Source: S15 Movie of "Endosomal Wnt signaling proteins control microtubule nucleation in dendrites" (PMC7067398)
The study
The authors ask how sites where new microtubules form are positioned in the dendrites of Drosophila sensory neurons, and whether Wnt signalling proteins, including the scaffold protein Axin, play a part. They image ddaE neurons (class I dendritic arborization cells of the body wall) in whole, living third-instar larvae.

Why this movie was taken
It tests what happens when Axin is put in an unusual place. The neuron expresses Axin-RFP-ActA (red), Axin fused to a red protein and a short sequence that targets it to the outer mitochondrial membrane. It also expresses EB1-GFP (green), which marks growing microtubule plus ends as moving spots called comets. A single merged panel shows part of a dendrite. The methods give one frame per second for 300 s on a confocal microscope for this marker pair; the file has 273 frames and the sampled frames show no clock, so exact timing is unsure. The direction of the cell body is not stated. Scale bar 2 µm. Arrows that appear are the authors' annotations.

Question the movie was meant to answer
When Axin is targeted to mitochondria, do new EB1 comets appear in the dendrite, and if so where, how often and in which directions do they move?

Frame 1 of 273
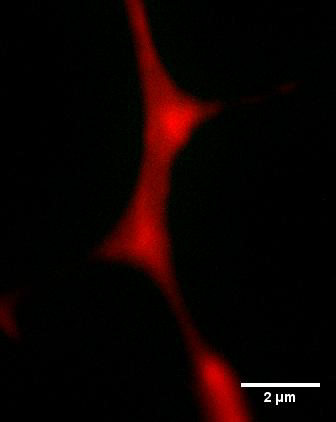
This is a stretch of dendrite from a ddaE sensory neuron, which spreads its branches under the larval body wall. Its microtubules serve as transport tracks and are continually renewed by plus-end growth, which EB1-GFP marks as moving comets. In mature dendrites of these neurons, other work shows that most microtubules point their plus ends toward the cell body, so most comets travel that way. New microtubules are nucleated locally, away from any centrosome, and γ-tubulin, the nucleator, concentrates at branch points (PMC11703082).

Here Axin carries an outer-mitochondrial-membrane anchor. If Axin can recruit nucleation machinery, comets should start repeatedly from Axin-bearing mitochondria, possibly in both directions. A comet that merely passes through would not count.

At the start, Axin-RFP-ActA is abundant along the dendrite and strongest in two widened, triangular sites where fine side processes leave the shaft, and in a swelling farther along, beyond a thin neck. These are probably mitochondria-rich regions, since mitochondria are known to collect at branch points here (PMC5940173), although the signal is too continuous to resolve single organelles and there is no separate mitochondrial marker. EB1 is almost undetectable anywhere in the dendrite, so the lack of comets says nothing about whether plus ends are growing.

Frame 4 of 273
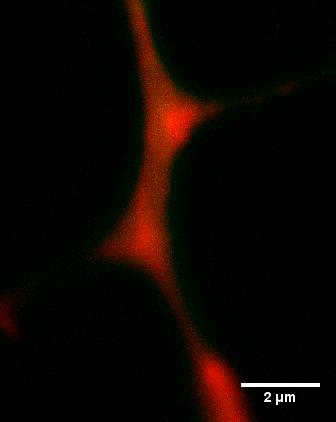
The dendrite now shows its soluble pool of EB1-GFP, the reserve from which EB1 continually binds and leaves growing microtubule tips. The signal rises evenly through the shaft, both branch sites and faintly along the fine side processes, without a front or a starting point. Within about three frames, probably a few seconds, this is too fast for new protein synthesis and too uniform for a burst of nucleation. EB1 first appears blurred and then sharpens, so the dendrite is most likely coming into focus. Frame 1's lack of comets therefore says little, because EB1 was barely detected there.

No compact EB1 spot moves away from the Axin-rich sites yet, so there is no evidence of nucleation at this point. Axin-RFP-ActA stays sharp and unchanged while EB1 passes from absent to blurred to clearer. A live signal should have blurred too, so the Axin shown is probably one still image, and its fixed position says nothing about how mobile Axin or its mitochondria are.

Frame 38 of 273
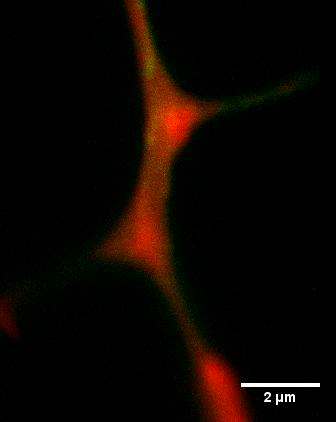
Microtubules are now growing in this dendrite, and from the start they grow in opposite directions. One EB1-GFP comet forms in the shaft just below the upper branch, at the edge opposite the bright Axin focus and about 0.65 µm from it. It is distinct by frames 16–17, holds there until about frame 24, then climbs past the level of the focus at about 0.1 µm per frame. This could be a newly nucleated microtubule, but regrowth of an existing one or a plus end coming into focus would look the same.

A brighter comet enters from beyond the field at frame 22 and grows down the shaft toward the upper branch, also at about 0.1 µm per frame. It is the one still visible above the branch at frame 38, so this microtubule points the opposite way.

At the lower branch, a fainter comet appears at the mouth of the side process at frame 16 and crosses below the Axin focus to the neck-side edge of the shaft by frame 24, about 1 µm, before fading. It passes through, so it is no product of that focus. Repeated starts from Axin-rich sites are not yet established.

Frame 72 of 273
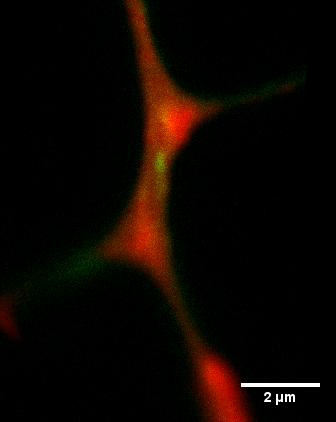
A microtubule now appears to start growing at the Axin-rich lower branch site. EB1 was not concentrated there through frame 51; a faint spot lies about 0.3 µm from the Axin focus at frame 52, is clear by frame 54 and becomes a compact, moving comet by frame 57. It climbs the shaft to just below the upper branch site by frame 72, at about 0.14 µm per frame. That steady advance marks polymerization at a plus end. No comet is seen approaching in the preceding frames, so local nucleation is the attractive reading, though regrowth of an existing microtubule, or an arrival through the out-of-focus side process, would look similar.

Beyond the upper branch, another microtubule grows the opposite way: its comet moves down toward the branch from frame 46 to 54 at about 0.07 µm per frame, then fades just short of it. A third comet enters along the lower side process by about frame 57 and nears the branch, fainter, at frame 72. It was already growing out in the process, so it is not a product of this Axin focus.

A faint EB1 spot also sits beside the upper Axin focus, a candidate start that needs to move before it counts.

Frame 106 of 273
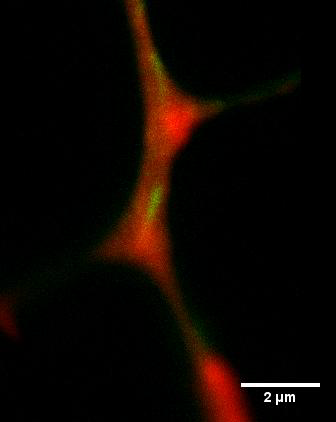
Plus-end growth now carries on repeatedly through the Axin-rich sites, but some of it clearly comes from elsewhere. The comet from the lower side process enters the branch, crosses beside the Axin focus by frame 83 and bends up the shaft, so its microtubule was not born there. It then slows just above the focus from about frame 89 to 100 before advancing by frame 106. Its comet stays bright throughout, so slowed growth of one microtubule is the simplest reading, although a second start there is possible.

The candidate spot beside the upper Axin focus does move: it leaves up the shaft from about frame 72 to 92 at only about 0.05 µm per frame, so a slow plus end started or resumed there. The earlier shaft comet reaches the same site by about frame 82, lingers until about frame 96, then grows on up the shaft at about 0.13 µm per frame. Against them, another comet enters from beyond the field and grows down toward the branch from frame 82 to 95 at about 0.11 µm per frame, so polarity beyond the branch is mixed.

At the Axin-rich swelling, a compact comet appears abruptly at frame 95 and begins climbing the neck. It may have started in the swelling, but this region had just come back into focus.

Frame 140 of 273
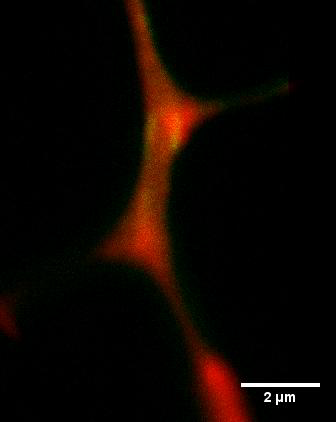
Plus ends are now growing in both directions through the Axin-rich branch sites. The comet that appeared at the swelling climbs the neck at about 0.12 µm per frame and reaches the lower Axin focus around frame 129. It passes through, so it is no product of that focus, though it may have begun in the swelling.

Ahead of it, a separate comet appears at frames 112–113 in the shaft about 0.7 µm neckward of the lower focus, with dark dendrite between it and the comet behind. It passes the focus and climbs to the upper branch by frame 140, at about 0.12–0.15 µm per frame. This could be a local start, but the region was blurred a few frames before, so an arrival remains possible.

Beyond the upper branch, one comet grows away and leaves by about frame 128. A second separates from it at about frames 112–116, some 1.6 µm beyond the upper Axin focus, and grows the opposite way, passing into the focus by about frame 128 and reaching its lower edge by frame 140 at about 0.08–0.09 µm per frame. It splits off near where an inward comet was last seen around frame 97, so a paused tip may have resumed. Its track shows mixed polarity and that it did not start at the focus.

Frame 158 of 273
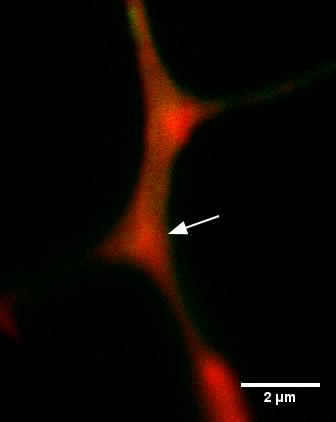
Plus ends now grow past each other between the two branch sites, which confirms mixed microtubule polarity in this shaft. The comet traced inward from beyond the upper branch leaves the lower edge of the Axin focus and moves about 0.8 µm down the shaft from frame 140 to 145. Along the opposite edge, the comet that came up from the neck climbs toward it.

Both comets, and everything else in view, change abruptly between frames 145 and 146, together with the focus and the edge of the field. Time was probably skipped there, so their loss does not show that growth ended.

After the jump, one comet advances beyond the upper branch from frame 146 to 158 at about 0.1 µm per frame, showing sustained polymerization. It may be one of those climbing earlier, but the gap prevents a firm link.

At frame 158 the authors' arrow marks the shaft edge beside the lower Axin focus. EB1 is still diffuse there, so nucleation is not yet demonstrated; a compact spot must emerge and move.

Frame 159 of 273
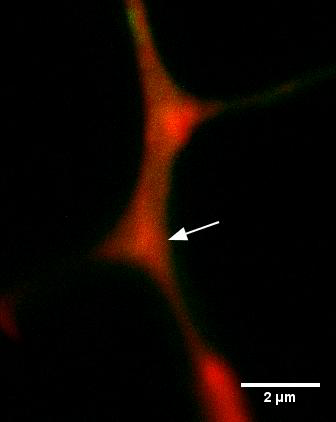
No new microtubule growth can be resolved over this single frame. EB1 stays diffuse in the shaft beside the lower Axin focus, with no compact comet at the arrow tip. The authors' hand-placed arrow has shifted slightly, by about 0.15 µm, but with no EB1 spot beneath it this is not evidence of a moving plus end. It still marks the area they want watched.

The comet beyond the upper branch still carries EB1, so its plus end is probably still polymerizing, although one frame is too short to show its advance clearly. EB1 looks slightly blurred and dimmer along the shaft, within the focus changes seen throughout, so it carries no biological meaning.

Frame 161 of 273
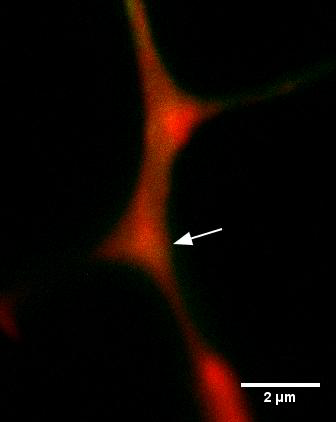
No growing plus end can yet be distinguished beside the lower Axin focus. EB1 there is no brighter than it was at frames 159 and 160; it stands out a little more only because the shaft above has dimmed, probably through a slight change of focus. A patch must brighten in its own right, sharpen and move before it counts as a comet.

Beyond the upper branch, the outgoing microtubule keeps polymerizing: its comet advances at roughly 0.1–0.15 µm per frame and is now leaving the field. Its fading here therefore does not show that growth ended.

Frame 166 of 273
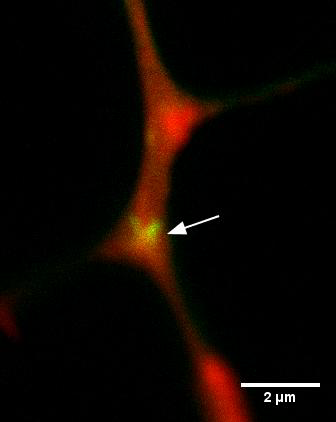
Microtubule growth now starts inside the Axin-rich lower branch site, the clearest candidate nucleation so far. EB1 rises sharply at the focus at frame 162, within about 0.2 µm of the brightest Axin, while the shaft above does not change. It brightens through frames 163–165, then forks by frame 166 into a strong arm along the arrow-side shaft edge and a weaker one on the side-process side. The brighter plus end advances about 0.4 µm up the shaft from frame 163, roughly 0.15 µm per frame. The fork suggests at least two microtubules growing from nearly the same place.

No comet approaches through the neck or shaft beforehand, which favours a local start, such as nucleators recruited by Axin. The site also lies within about 0.2 µm of where the comet of frames 52–57 arose, so it may be a repeated source. Clustered regrowth of existing microtubules, or tips rising into focus, could still look like this.

Opposite the upper Axin focus, a faint EB1 spot appears from frame 164 at the place where the comet of frame 16 formed, but it has not moved.

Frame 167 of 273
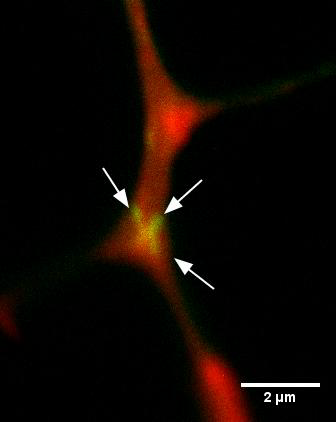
The cluster of plus ends at the lower Axin focus now fans out in three directions, which strengthens the case for local nucleation. The two EB1 arms pointing up the shaft separate along opposite edges, advancing roughly 0.2–0.3 µm, while a third, fainter arm extends toward the neck. The authors now place an arrow at each.

Growth toward the neck needs further travel to confirm it, since it rests on one frame of elongation. At least three microtubules diverging from nearly one place are hard to explain by passing comets. The likeliest reading is several nucleators at the Axin-bearing site, firing close together without a fixed orientation. Regrowth of several existing ends is less simple but remains possible.

The steps exceed the earlier 0.1–0.15 µm per frame, but blurred, lengthening comets make a single-frame rate unreliable. The EB1 spot opposite the upper Axin focus persists without clear movement.

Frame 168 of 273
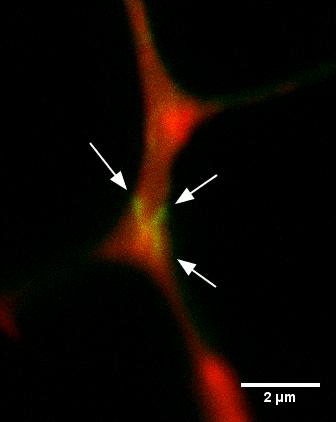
The two microtubules pointing toward the upper branch keep polymerizing away from their common starting area. Their EB1 comets each advance another 0.2 µm or so along opposite edges of the shaft. This second consecutive step makes them sustained plus-end growth rather than an EB1 patch changing shape. It also suggests they are somewhat faster than the earlier 0.1–0.15 µm per frame, although the comet edges are blurred.

EB1 thins out at the shared origin as the tips leave. That is expected, because EB1 binds the newest part of the lattice and soon comes off the older part behind it.

The arm toward the neck stays elongated, but its end advances by less than 0.1 µm, close to the measurement limit. Growth in that direction therefore remains provisional. The EB1 spot opposite the upper Axin focus weakens without having clearly travelled, so it gives no support for a start there.

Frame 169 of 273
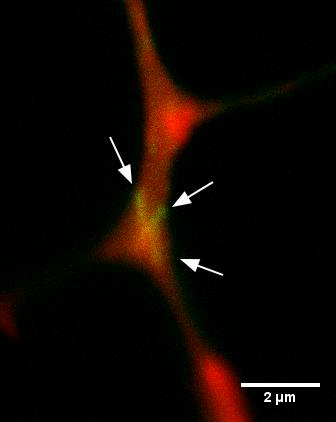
The microtubules that grew out of the lower Axin site now behave differently from one another. The one along the side-process edge keeps polymerizing: its EB1 comet climbs another 0.15 µm or so. That is back within the range of the earlier comets, so the faster growth I suggested at frame 168 may have been only a brief spurt or blur. The comet on the opposite edge dims slightly and does not measurably advance, perhaps because its plus end has paused near the dendrite wall, or because it is tilting out of focus. Tips that elongate independently fit separate microtubules rather than one shared EB1 patch.

The neckward arm is fainter but reaches about 0.15 µm farther toward the neck, a first hint that it too is lengthening, although its blurred end makes one step unreliable. EB1 keeps thinning around the shared origin, and no fresh comet forms there, so this looks like one burst so far rather than continuous nucleation.

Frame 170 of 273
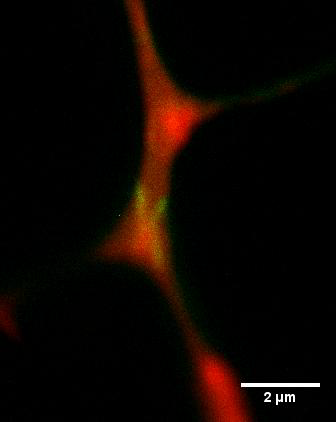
The microtubule along the edge opposite the side process is growing again. Its EB1 comet has sharpened and climbed about 0.15–0.2 µm, so the hesitation at frame 169 was either a very brief pause or a slight tilt out of focus, not the end of growth. The tip along the side-process edge also keeps polymerizing, with its leading end moving by a similar amount.

EB1 has now thinned enough around the starting area that the comets nearly separate there, and the neckward arm stands out as a distinct streak beside the Axin focus. That supports three distinct microtubules rather than one spreading EB1 patch. The neckward end barely advances in this frame, though it lies about 0.2–0.3 µm farther out than at frame 166; a newly started or slowly growing plus end would both fit.

No second burst follows yet as the two upward comets leave the site.

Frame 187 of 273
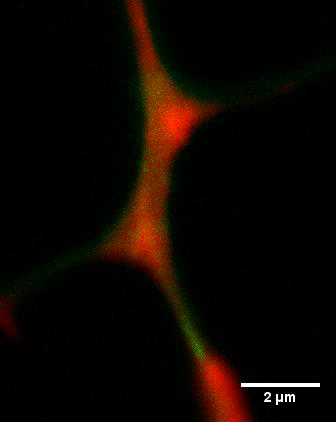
Microtubules that started together at the lower Axin focus now clearly grow in opposite directions. The neckward plus end, provisional until now, lengthens rapidly by frame 173, then its EB1 comet runs down the neck to the edge of the swelling by frame 187. It covers about 2.5 µm at an average of roughly 0.15 µm per frame. The side-process-edge comet climbs past the upper Axin focus at a similar rate by frame 184. Two long, opposed tracks from one site make local nucleation without fixed orientation the likeliest reading.

The third tip slows soon after frame 170 and its EB1 fades, becoming hard to find by about frame 181. EB1 leaves ends that stop growing, so this microtubule probably paused or began shrinking, making its earlier hesitation a possible prelude.

By frames 186–187 the whole dendrite blurs and diffuse EB1 rises, side processes included, probably from a focus shift. The climbing comet is still there as a softened patch just beyond the upper Axin focus. No second burst has formed at the lower focus.

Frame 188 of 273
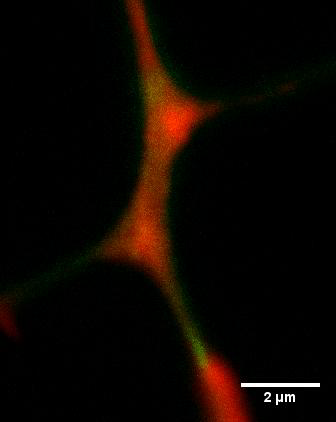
The neckward microtubule is still polymerizing as it meets the Axin-rich swelling. Its EB1 comet remains compact and its leading end moves roughly 0.2 µm farther, now just overlapping the swelling's edge. This is close to its earlier average, given the uncertainty of a single step, so the narrow neck and the start of the swelling have not visibly stopped the plus end.

The dendrite's outline sharpens again along the shaft edges and side processes, which supports a brief displacement or focus change at frame 187 rather than a real rise in EB1. The comet that climbed from the lower focus is a clear EB1 patch just beyond the upper Axin focus. It has been continuous since passing there, so this plus end is still growing away from the branch.

EB1 stays diffuse at the lower Axin focus, so no second burst has begun.

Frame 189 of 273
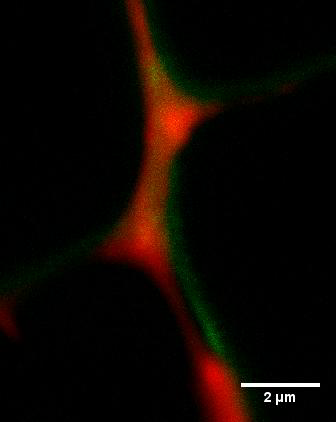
The larva has probably moved, so this frame says little about microtubule growth. EB1-GFP has not left the dendrite. Its whole outline, including the shaft, neck and both side processes, is displaced together by about 0.3 µm, while the Axin layer does not change at all. No cellular process would carry EB1 out of every branch within one frame. A twitch of the body wall explains it, and the unmoved Axin layer is further evidence that it is a still image rather than a live signal. The same movement may account for the haze at frame 187.

The neckward microtubule still carries a compact EB1 comet near the swelling, so its plus end is probably still polymerizing. The comet's apparent sideways and backward displacement is not shrinkage, and its true step cannot be measured. The comet beyond the upper branch is displaced too, so its step cannot be measured either. Faint EB1 beside the lower Axin focus cannot be counted as a new start while the dendrite is displaced.

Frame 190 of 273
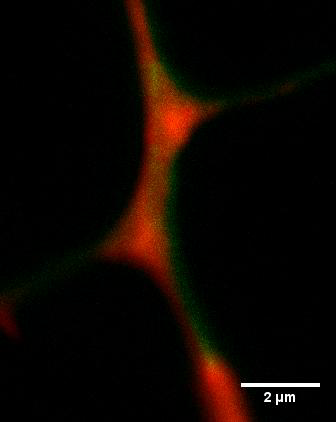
The dendrite is settling back after the larva's movement, so most of this change is displacement rather than microtubule growth. EB1-GFP returns toward its earlier position along the shaft, neck and side processes together, leaving an offset of only about 0.1 µm. Such a quick, shared return fits a body-wall twitch that is relaxing.

The neckward microtubule's EB1 comet again overlaps the edge of the swelling, as it did at frame 188. Its plus end has therefore survived the movement, but the apparent step mixes growth with the dendrite's return and gives no rate. The comet is fainter, yet EB1 dims along the whole neck too, so this does not show that polymerization is ending.

Beyond the upper branch, the climbing comet persists, with no step that can be separated from the displacement. At the lower Axin focus EB1 remains diffuse, with no sign of a second burst.

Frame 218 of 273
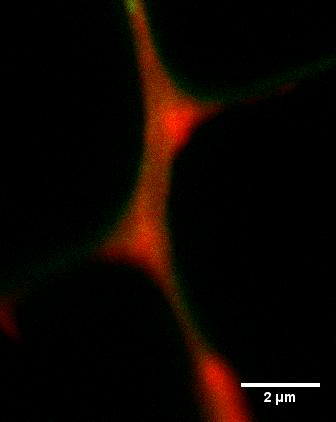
The burst from the lower Axin focus is ending, with no second one in the roughly 50 frames since it began. EB1 stays diffuse there, so if this Axin-rich site nucleates microtubules, it does so intermittently.

Both long-lived products of the burst keep growing until they leave view. The comet beyond the upper branch advances outward at about 0.12 µm per frame and reaches the field's edge by about frame 205. The neckward comet enters the swelling and continues through it at roughly 0.1 µm per frame, reaching the far edge of view around frame 204, so this Axin-rich region does not stop the plus end.

A compact comet appears mid-shaft at frames 192–193, close to where the third tip faded and slightly behind it. It climbs about 0.4 µm by frame 199, then stalls and dims. Rescue of that microtubule after a short shrinkage is plausible, though a new start is possible.

From frame 215 a new EB1 spot appears at the far end of the shaft and edges inward by frame 218, so it is probably a plus end arriving from beyond the field.

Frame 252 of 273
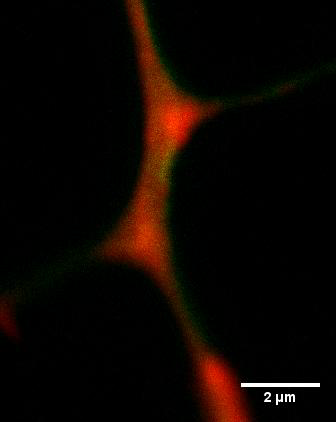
A single microtubule grows down the shaft from beyond the field and gives the longest complete track in this direction above the lower branch. The EB1 spot at the far end of the shaft at frame 218 follows the side-process edge to the upper branch by frame 235. It stays visible, though blurred, beside the Axin focus around frame 241, emerges at its lower edge by frame 246 and reaches the mid-shaft by frame 252. It covers about 4.4 µm at roughly 0.13 µm per frame, with the same rate before and after the Axin-rich site, so its plus end polymerizes through without a pause and stays in the shaft rather than turning into the side process.

This microtubule was not nucleated at either Axin focus. It repeats the course of the comet that came inward and passed the upper focus by frame 140, and adds to several other inward comets beyond the branch, so opposed growth is a regular feature of this stretch rather than an exception. At frame 252 the comet is more diffuse, perhaps slightly out of focus. No second burst appears at the lower focus.

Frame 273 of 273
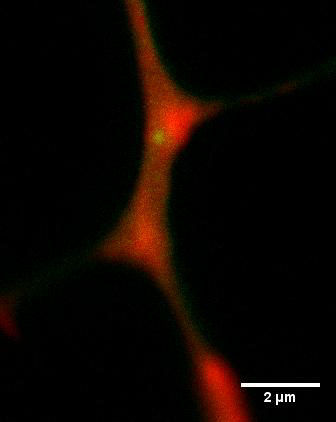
The downward-growing microtubule loses its visible EB1 comet soon after frame 252: only a diffuse trace remains at frame 255, and none is distinct at 259. Its plus end probably stopped growing in the mid-shaft, perhaps switching to shrinkage, although the blur beforehand means it could instead have left focus. The dendrite then shows no clear growing tip through frame 270, and no second burst at the lower Axin focus.

At frame 272 a faint EB1 patch appears in the shaft opposite the upper Axin focus, and by frame 273 it is a bright, compact spot about 0.5 µm from the focus's centre. It lies within about 0.2 µm of where spots formed at frames 16 and 164. This recurrence hints at a preferred starting site slightly away from the brightest Axin. No clear track leads to it, but the movie ends before the spot can move, so a plus end coming into focus is also possible.

The frames 162–205 burst remains the strongest evidence for local nucleation, with growth in both directions. Axin's own movement cannot be judged, because its layer never changes, and without a control here its causal role is not established.

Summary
The dendrite renews its microtubules by plus-end growth, seen as EB1-GFP comets advancing mostly at 0.1–0.15 µm per frame (per second, if the stated interval holds). Growth runs both ways throughout. Many comets climb the shaft, some arriving from the lower side process or from the swelling through the neck. Others come inward from beyond the field (frames 22–39, 46–54, 82–95 and 218–252), and one that appears beyond the upper branch grows down through it (frames 112–145). Many cross Axin-rich sites without having started there.

At frames 162–167, EB1 gathers at the lower Axin focus and divides into three arms. One plus end climbs past the upper branch and leaves the field by about frame 205; another runs down the neck and through the swelling to the edge of view by about frame 204; the third fades in the shaft. No second burst follows. All tracks break at frame 146, where time was probably skipped.

The Axin-RFP-ActA layer never changes, even when EB1 shifts by about 0.3 µm at frame 189, so it is almost certainly one still image. Axin's and its mitochondria's movement cannot be judged, and positions relative to Axin assume it stayed put.

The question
The movie answers partly. New comets do appear at an Axin-rich site: three arise together at the lower branch, and two travel micrometres in opposite directions, one up the shaft and one toward the swelling. No comet was seen arriving beforehand, so local nucleation is the likeliest reading. This fits other work reporting that Axin moved to mitochondria is enough to bring γ-tubulin there (PMC11703082).

Frequency is poorly defined. Besides the burst, the best candidate is a comet that starts about 0.3 µm from the lower focus at frames 52–57, close to the later burst's origin, and climbs. Weaker ones are in the shaft opposite the upper focus (frame 16), beside that focus (about frame 70), in the swelling (frame 95) and about 0.7 µm neckward of the lower focus (frames 112–113). Regrowth, or a tip entering from out of focus, remains possible for these. Single mitochondria are not resolved, and branch points normally gather mitochondria, Axin and new microtubules anyway (PMC5940173, PMC11703082). No control is shown, so Axin's causal role is not established here.

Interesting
1. Three plus ends appear almost together within about 0.2 µm of the lower focus, and an earlier single comet arose nearly there, followed by a long quiet period. This could mean that clustered nucleators are activated together and intermittently; severing followed by regrowth could look similar. I am fairly confident of the burst, less of its cause. Imaging γ-tubulin with EB1, with and without γ-tubulin or severing-enzyme knockdown, would separate these.

2. Polarity is mixed, whereas over 90% of microtubules in Drosophila dendrites are normally minus-end-out (PMC5940173). Undirected starts from misplaced Axin could feed the opposed population, but most inward comets came from beyond the field, so their source is unseen. Confidence in the mixed growth is high, in the cause low. Matching EB1 movies with ActA alone, with the cell body in view, would test it.

3. EB1 spots recur in the shaft opposite the upper Axin focus (frames 16, 164 and 273), within about 0.2 µm of one another. This may be a preferred starting or regrowth site slightly away from the brightest Axin. Confidence is low, because only the first clearly travelled. Longer, faster imaging in several planes with live Axin and mitochondrial markers would test it.

4. Microtubules from the same burst have different fates. Two grow for micrometres, while the third loses EB1, and a comet appears near its last position at frames 192–193. Rescue is plausible, with low to moderate confidence; a new start is possible. Labelling the microtubule lattice alongside EB1 would show whether the old microtubule survived.

